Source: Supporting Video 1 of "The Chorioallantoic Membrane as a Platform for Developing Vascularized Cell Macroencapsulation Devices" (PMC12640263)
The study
The authors grow Leghorn chick embryos outside the shell (moved to a dish on embryonic day 3) and use the chorioallantoic membrane (CAM), a vascularized membrane of the embryo, to test semipermeable membrane inserts intended for implantable cell devices.

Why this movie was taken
It is part of the basic description of the CAM vasculature, alongside histology, electron microscopy and ultrasound imaging. It is a single-panel bright-field live recording at high magnification (40x). No fluorescent marker is described; the caption identifies a central vessel (red) with smaller vessels on either side. No insert, hydrogel or drug treatment is mentioned for this movie. The embryo's age, the frame interval and the total duration are not stated; the paper calls the recording both live imaging and time-lapse. No clock or scale bar is visible in the first and last frames.

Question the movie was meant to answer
Is there any movement inside the CAM vessels, and if so, what moves, in which vessels and in which directions?

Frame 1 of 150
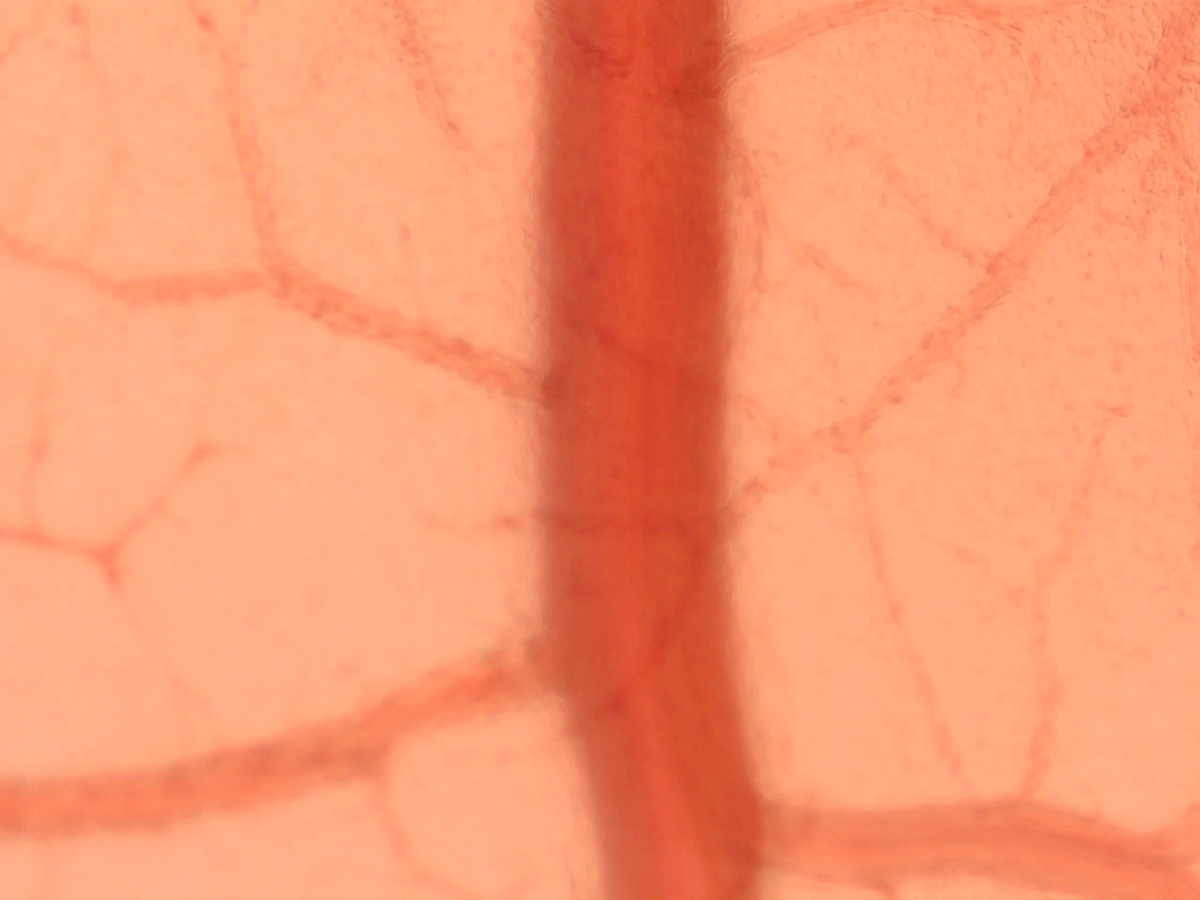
The system is the chick chorioallantoic membrane, the embryo's respiratory surface, where fused chorion and allantois carry a dense vascular bed through a thin mesoderm. From other work, allantoic arteries bring oxygen-poor blood from the embryo, a capillary plexus beneath the chorionic epithelium exchanges gas, and veins return oxygenated blood to the heart, which drives the circuit. Haemoglobin in the nucleated erythrocytes supplies the contrast here, so a vessel's darkness reports how much blood lies in the light path.

The vascular tree is already hierarchical and filled with blood. A broad trunk vessel connects with much narrower side branches on both flanks, and these divide into fine twigs. Some thin vessels cross the trunk without apparently joining it, so they lie at another depth. The side branches look granular, consistent with erythrocytes separated by plasma, whereas the trunk holds a deep, nearly continuous blood column. Its lengthwise pale and dark bands probably reflect parallel streams of differing cell content, perhaps delivered by tributaries, as in a vein; wall or depth effects could also contribute.

One frame cannot establish flow or separate artery from vein. The test is whether erythrocytes move, and whether they travel toward the trunk or away from it.

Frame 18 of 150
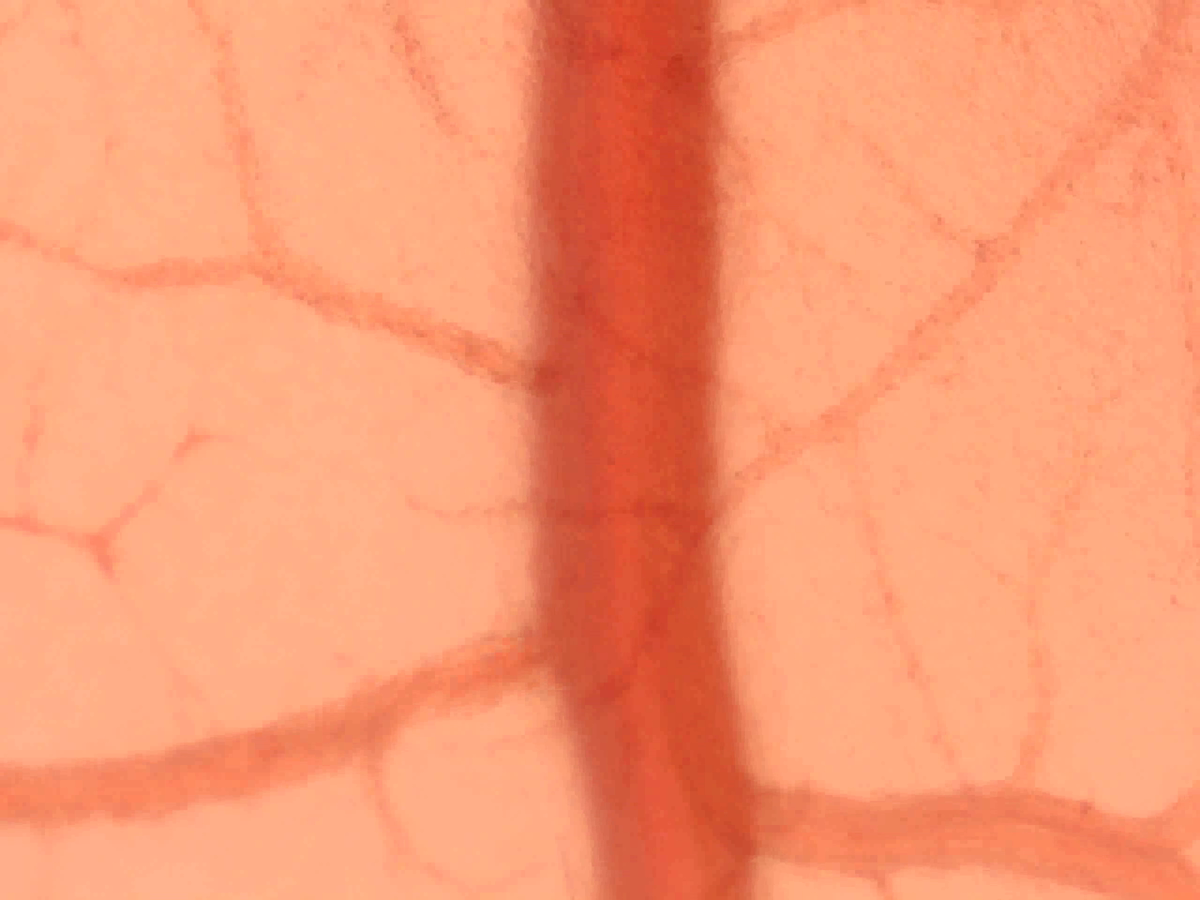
The flank branches are delivering blood into the trunk in pulses. In the upper flank branch, dark clusters of erythrocytes slide toward the trunk by up to about a third of the branch's width per frame, while the tissue beside it stays still. They nearly stop around frames 5 and 12, then move on again. This fits erythrocytes driven by a pulsing pressure through a fixed tube.

The trunk's pale central stream is lost below the lower flank junction around frame 7 and again around 14. Each time, darker blood spreads across from where the branch on the opposite flank joins the trunk's lower end. Pale blood then reappears first at that lower end while darker blood has reached the junction above. Blood in the trunk therefore probably runs from its lower end toward the upper flank branch. A vessel that gathers blood from side branches is a collecting vessel, probably a vein.

The trunk keeps its width, so there is no evident constriction or dilation. The whole bed shifts together, probably from embryo or membrane movement, though stage drift is possible.

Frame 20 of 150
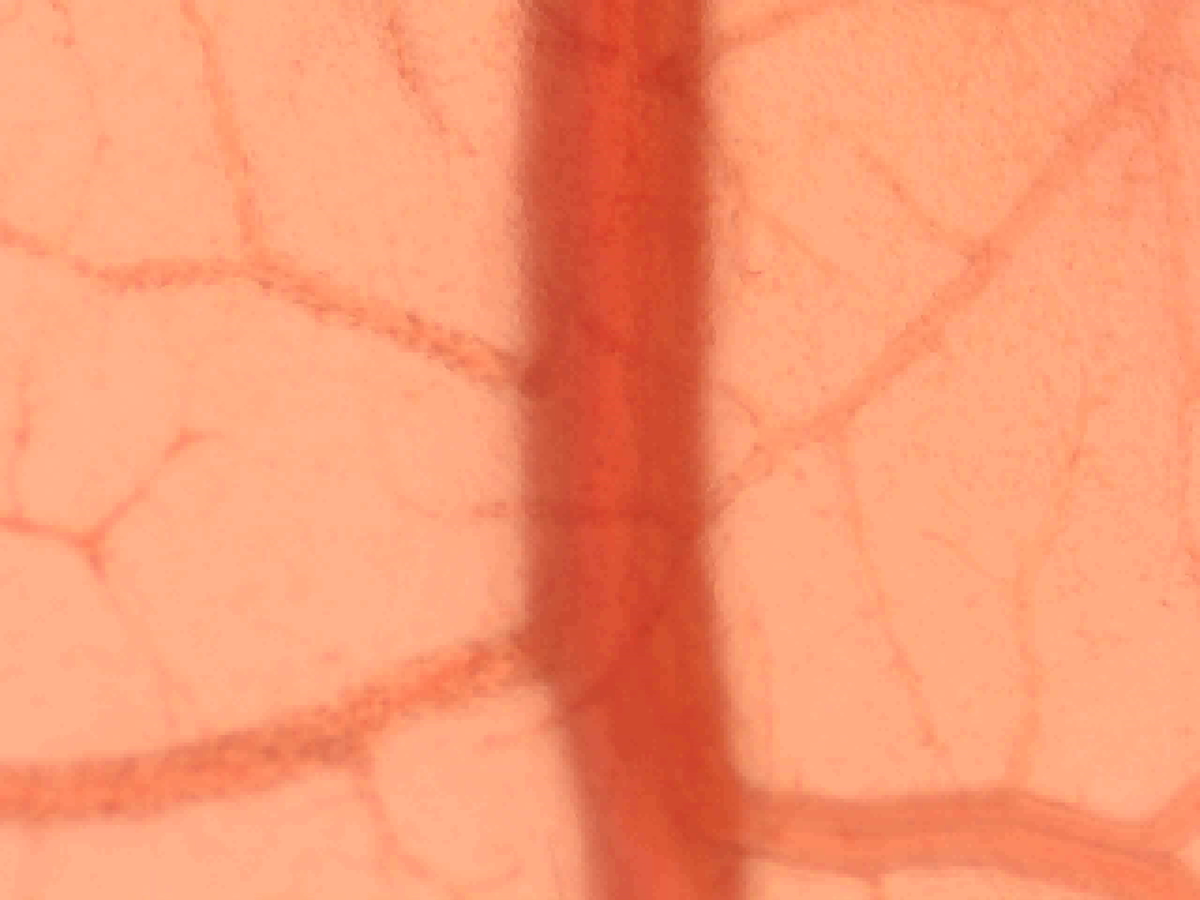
The trunk's blood goes through a third loss of its pale central stream, about six frames after the last. The stream runs past both large branch junctions at 18 and 19, then is gone at 20 below the lower of the two flank branches opposite the oblique vessel, leaving a broader, more uniformly dark column. Vessel width and crossing vessels are unchanged, so blood of different cell content fills that stretch.

Erythrocytes in the upper flank branch still move toward the trunk between 18 and 19. At 20 both flank branches look coarsely granular, as would fit cells slowed enough to be resolved. The whole image also refreshes and jumps in this one step, so the grain alone is weak evidence of slowing.

The large branch beside the lower trunk keeps a fine lengthwise line running from its fork toward the trunk. Two daughter streams flowing side by side would leave such a line, as in a tributary draining into a vein, which agrees with the other branches.

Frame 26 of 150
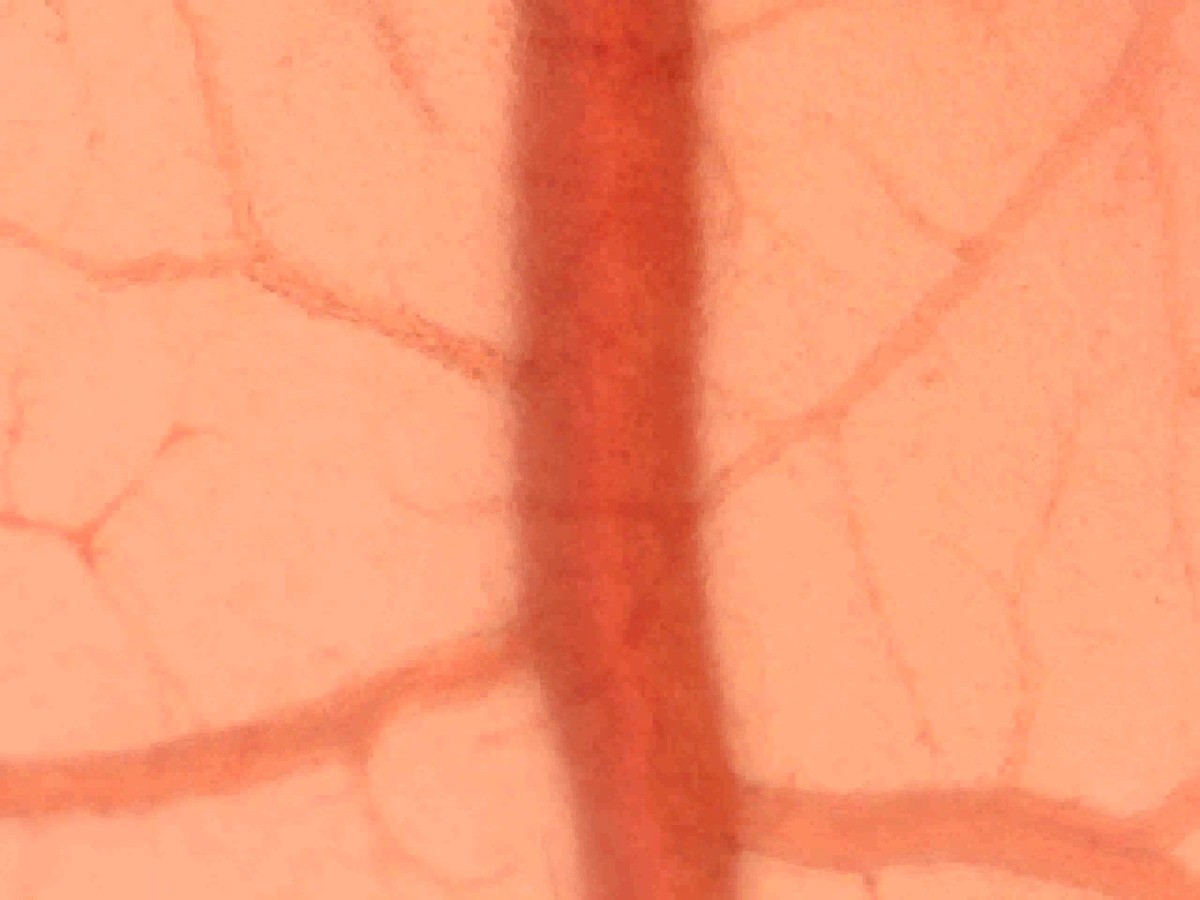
The trunk's blood regains its banded composition within an unchanged wall. The pale central stream lost at 20 is back by 23 and runs between darker lateral streams past both lower junctions until the end, where it begins to weaken again.

The upper flank branch carries erythrocytes toward the trunk throughout. They speed up from 23 to 25, then slow sharply by 26. In the same frame the trunk turns from cleanly banded to mottled, probably because its erythrocytes have also slowed enough to be resolved as grains rather than smeared into streaks. Speed therefore explains this texture better than packing alone, though compression could add to it.

The lower flank branch loses its coarse grains and looks smooth while blood is moving, as expected if the grain at 20 came partly from slow flow; image sharpness could also contribute. Trunk width holds, arguing against a visible vasomotor response.

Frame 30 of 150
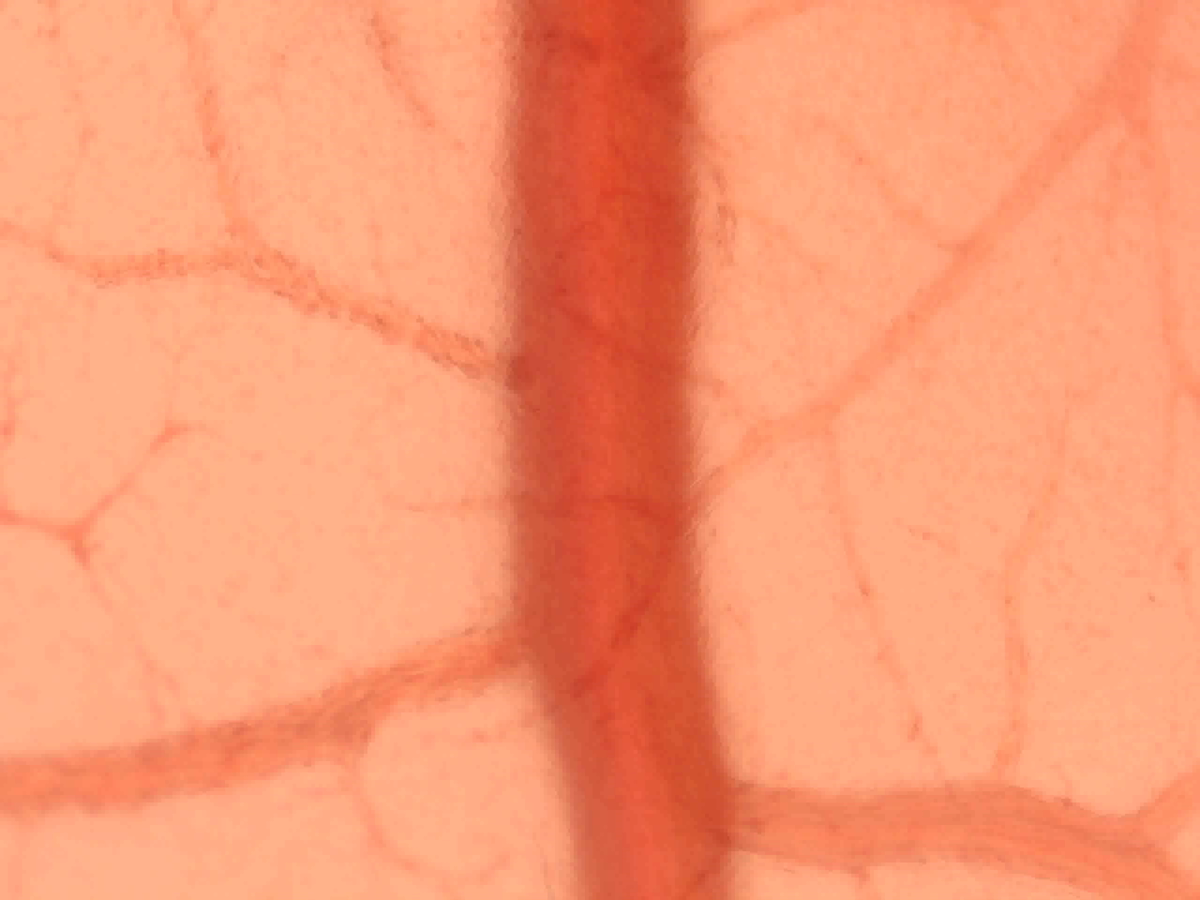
The trunk's pulse of darker blood comes again: the pale central stream below the lower flank junction fades at 27, is gone at 28 and returns at 29. Losses have now recurred every six to eight frames since the start, which points to a regular driving pulse, plausibly the heartbeat, although the recording gives no time scale. At 28 the dark lateral column on the side of the opposite lower branch widens across the whole trunk, so that branch, rather than the flank branch at the junction, is the likely source.

Erythrocytes in the upper flank branch creep toward the trunk at 26 to 28 and then gather speed, so the loss falls just after the slowest moment. The lower flank branch is coarsely granular at 28 and later shows fine lengthwise streaks, as slow and then faster cells would.

Fine vessels crossing the trunk now stand out, including one running obliquely from where the long oblique vessel meets its edge. That vessel therefore probably continues across the trunk at another depth, so my calling it a branch of the trunk may be wrong. Trunk width is unchanged.

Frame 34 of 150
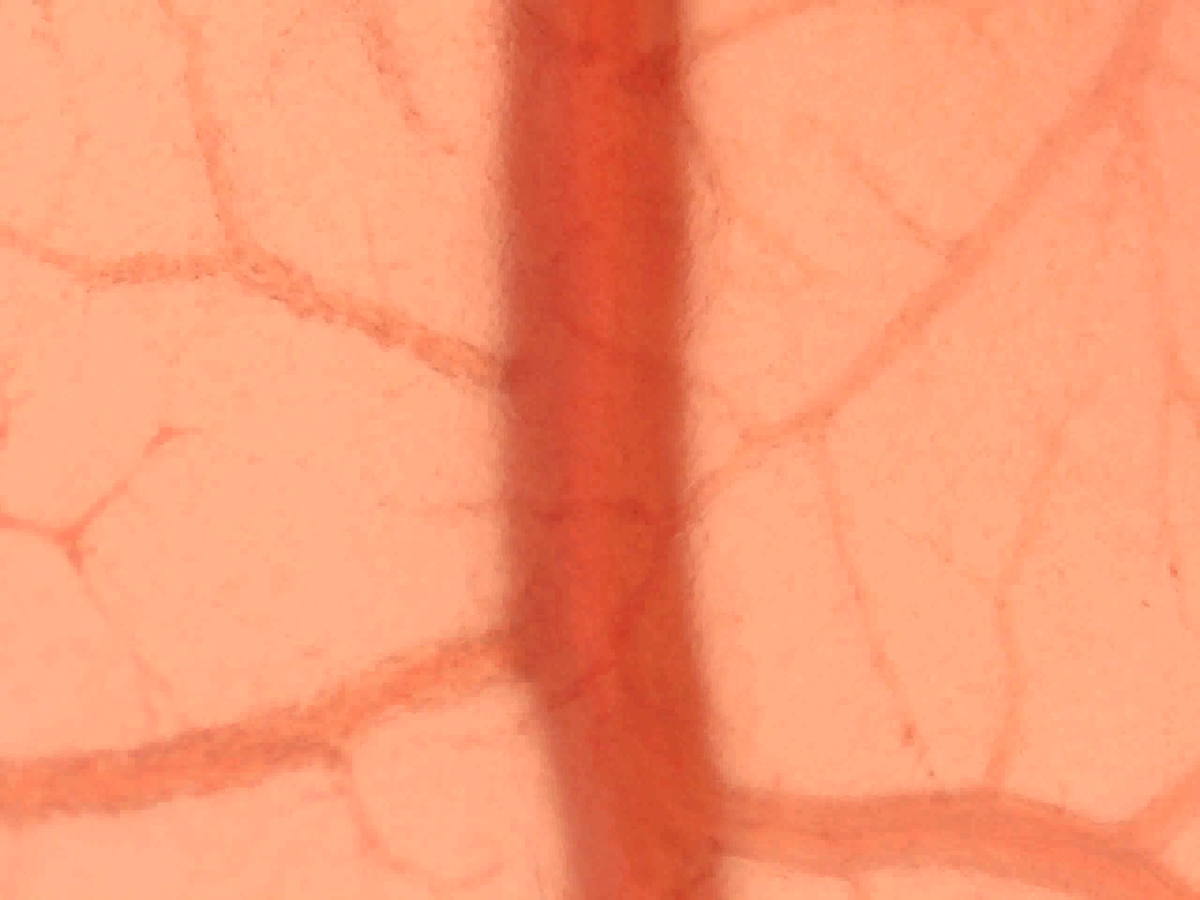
The trunk's blood changes composition again: the pale central stream runs past the lower flank junction at 33 and is lost below it at 34 while persisting above. This is the fifth loss, six to eight frames after each of the others, so the fluctuation is recurrent and probably rhythmic. A cardiac pulse is the likely driver, though nothing here records the heart.

The loss begins at the trunk's lower end, where dark blood from the opposite lower branch spreads across, and the pale stream above is still intact. Darker blood is thus entering from below and has not yet reached the upper stretch, which suits a trunk flowing from its lower end toward the upper flank branch.

Erythrocytes in the upper flank branch move only slowly toward the trunk from 32 to 34, with separate clusters and pale plasma gaps between them. The lower flank branch changes from fine streaks to coarse grains, as slowed cells would, though sharpness may contribute. Trunk width holds.

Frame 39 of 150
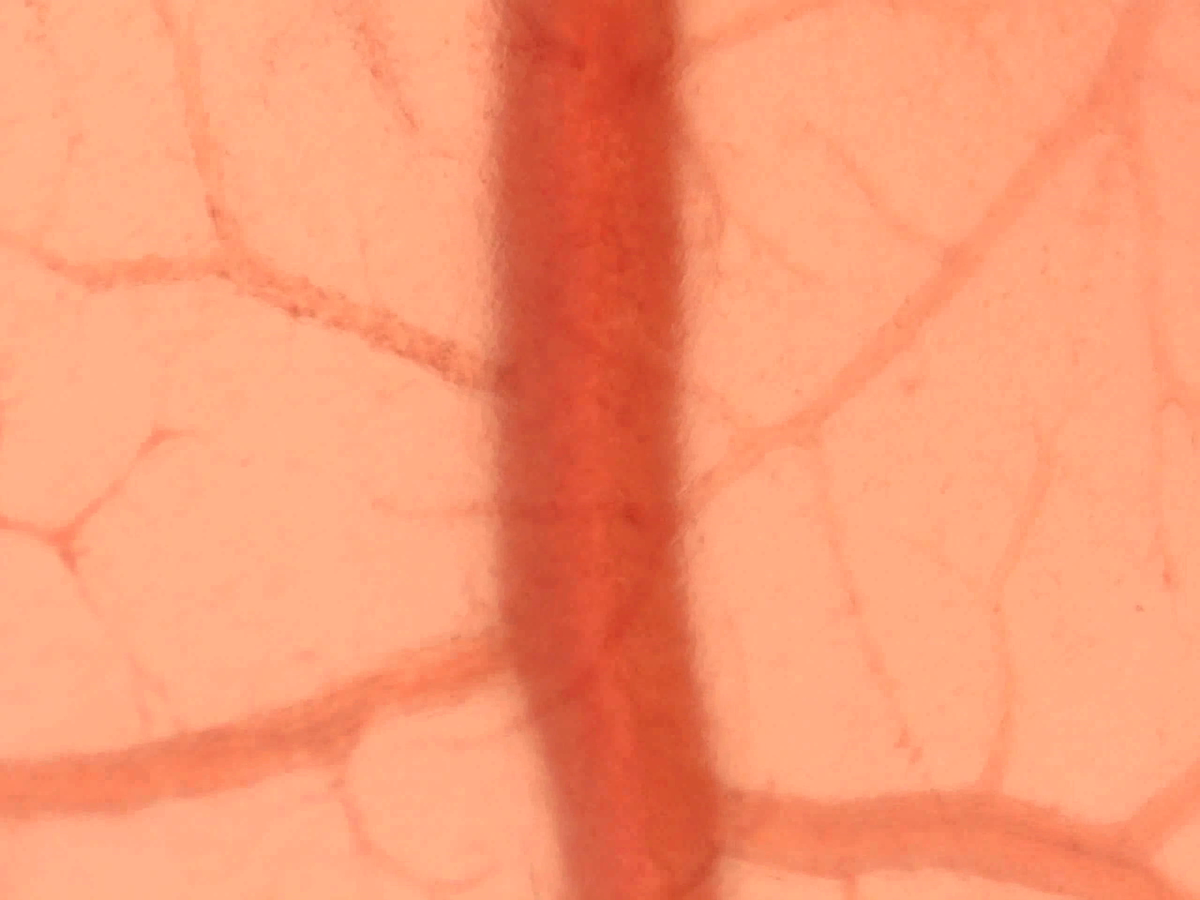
The trunk's blood regains its banded composition from the lower end upward. At 35 pale blood already shows at the lower end while the stretch at the flank junction is still dark; by 36 the pale stream runs continuously past the junction. Blood in the trunk is therefore moving from its lower end toward the upper flank branch, as in the earlier cycles.

Erythrocyte clusters in the upper flank branch can now be followed from frame to frame. They travel toward the trunk at about a quarter of the branch's width per frame from 34 to 38, then almost stop by 39. The faster flow and the return of the pale stream come together, and the lower flank branch changes from coarse grains to lengthwise streaks, as faster cells would.

Since the branches feed the trunk, the trunk is a collecting vessel and probably a vein. At 39 the restored stream looks mottled and wavy while the branch is nearly still, probably because trunk erythrocytes have slowed too. Trunk width is essentially unchanged, giving no sign of vasomotion.

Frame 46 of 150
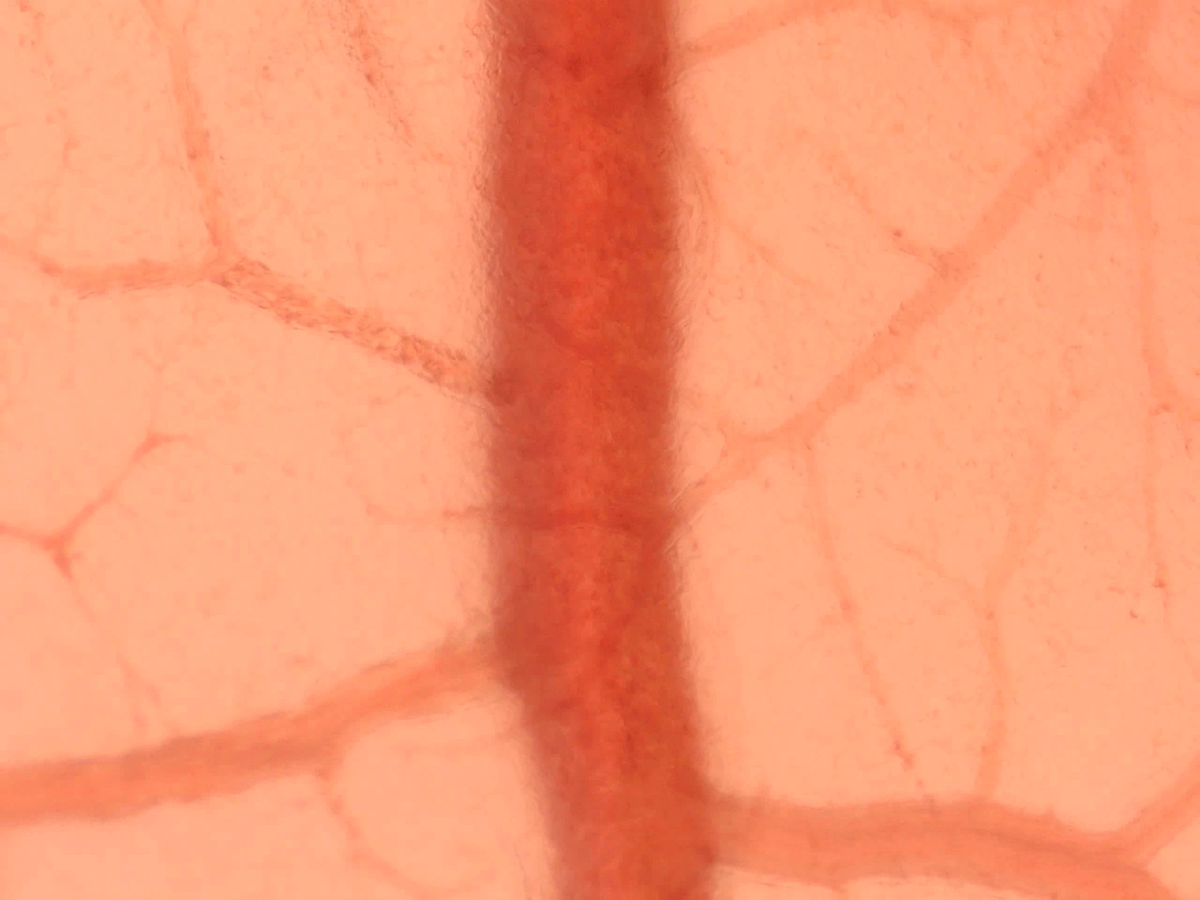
The trunk's blood goes through a sixth loss and return of its pale central stream. The stream is lost below the lower flank junction at 40, is back by 43, and starts to fade again at 46. The losses keep a spacing of about six to seven frames, whereas the recording refreshes every ten, so the refresh does not create this rhythm. Pulsed flow is the likely cause.

Erythrocytes in the upper flank branch run toward the trunk from 42 to 45, then halt. In the small tributary feeding that branch they move back briefly at 45 and 46, away from the trunk. A short reversal suits the low point of a pulse, perhaps pressure reflected from the heart up the veins, but that cause is a guess. By 46 the trunk's central stream is broken and mottled, probably because its slowed erythrocytes are resolved individually.

The fine vessel crossing the trunk shows separate dark grains, probably erythrocytes or small clusters, which later merge into a smoother dark line. Similar grains appear where the oblique vessel meets the trunk edge, so the two may be connected at one depth, though changing focus could reveal and hide them. Trunk width is essentially unchanged.

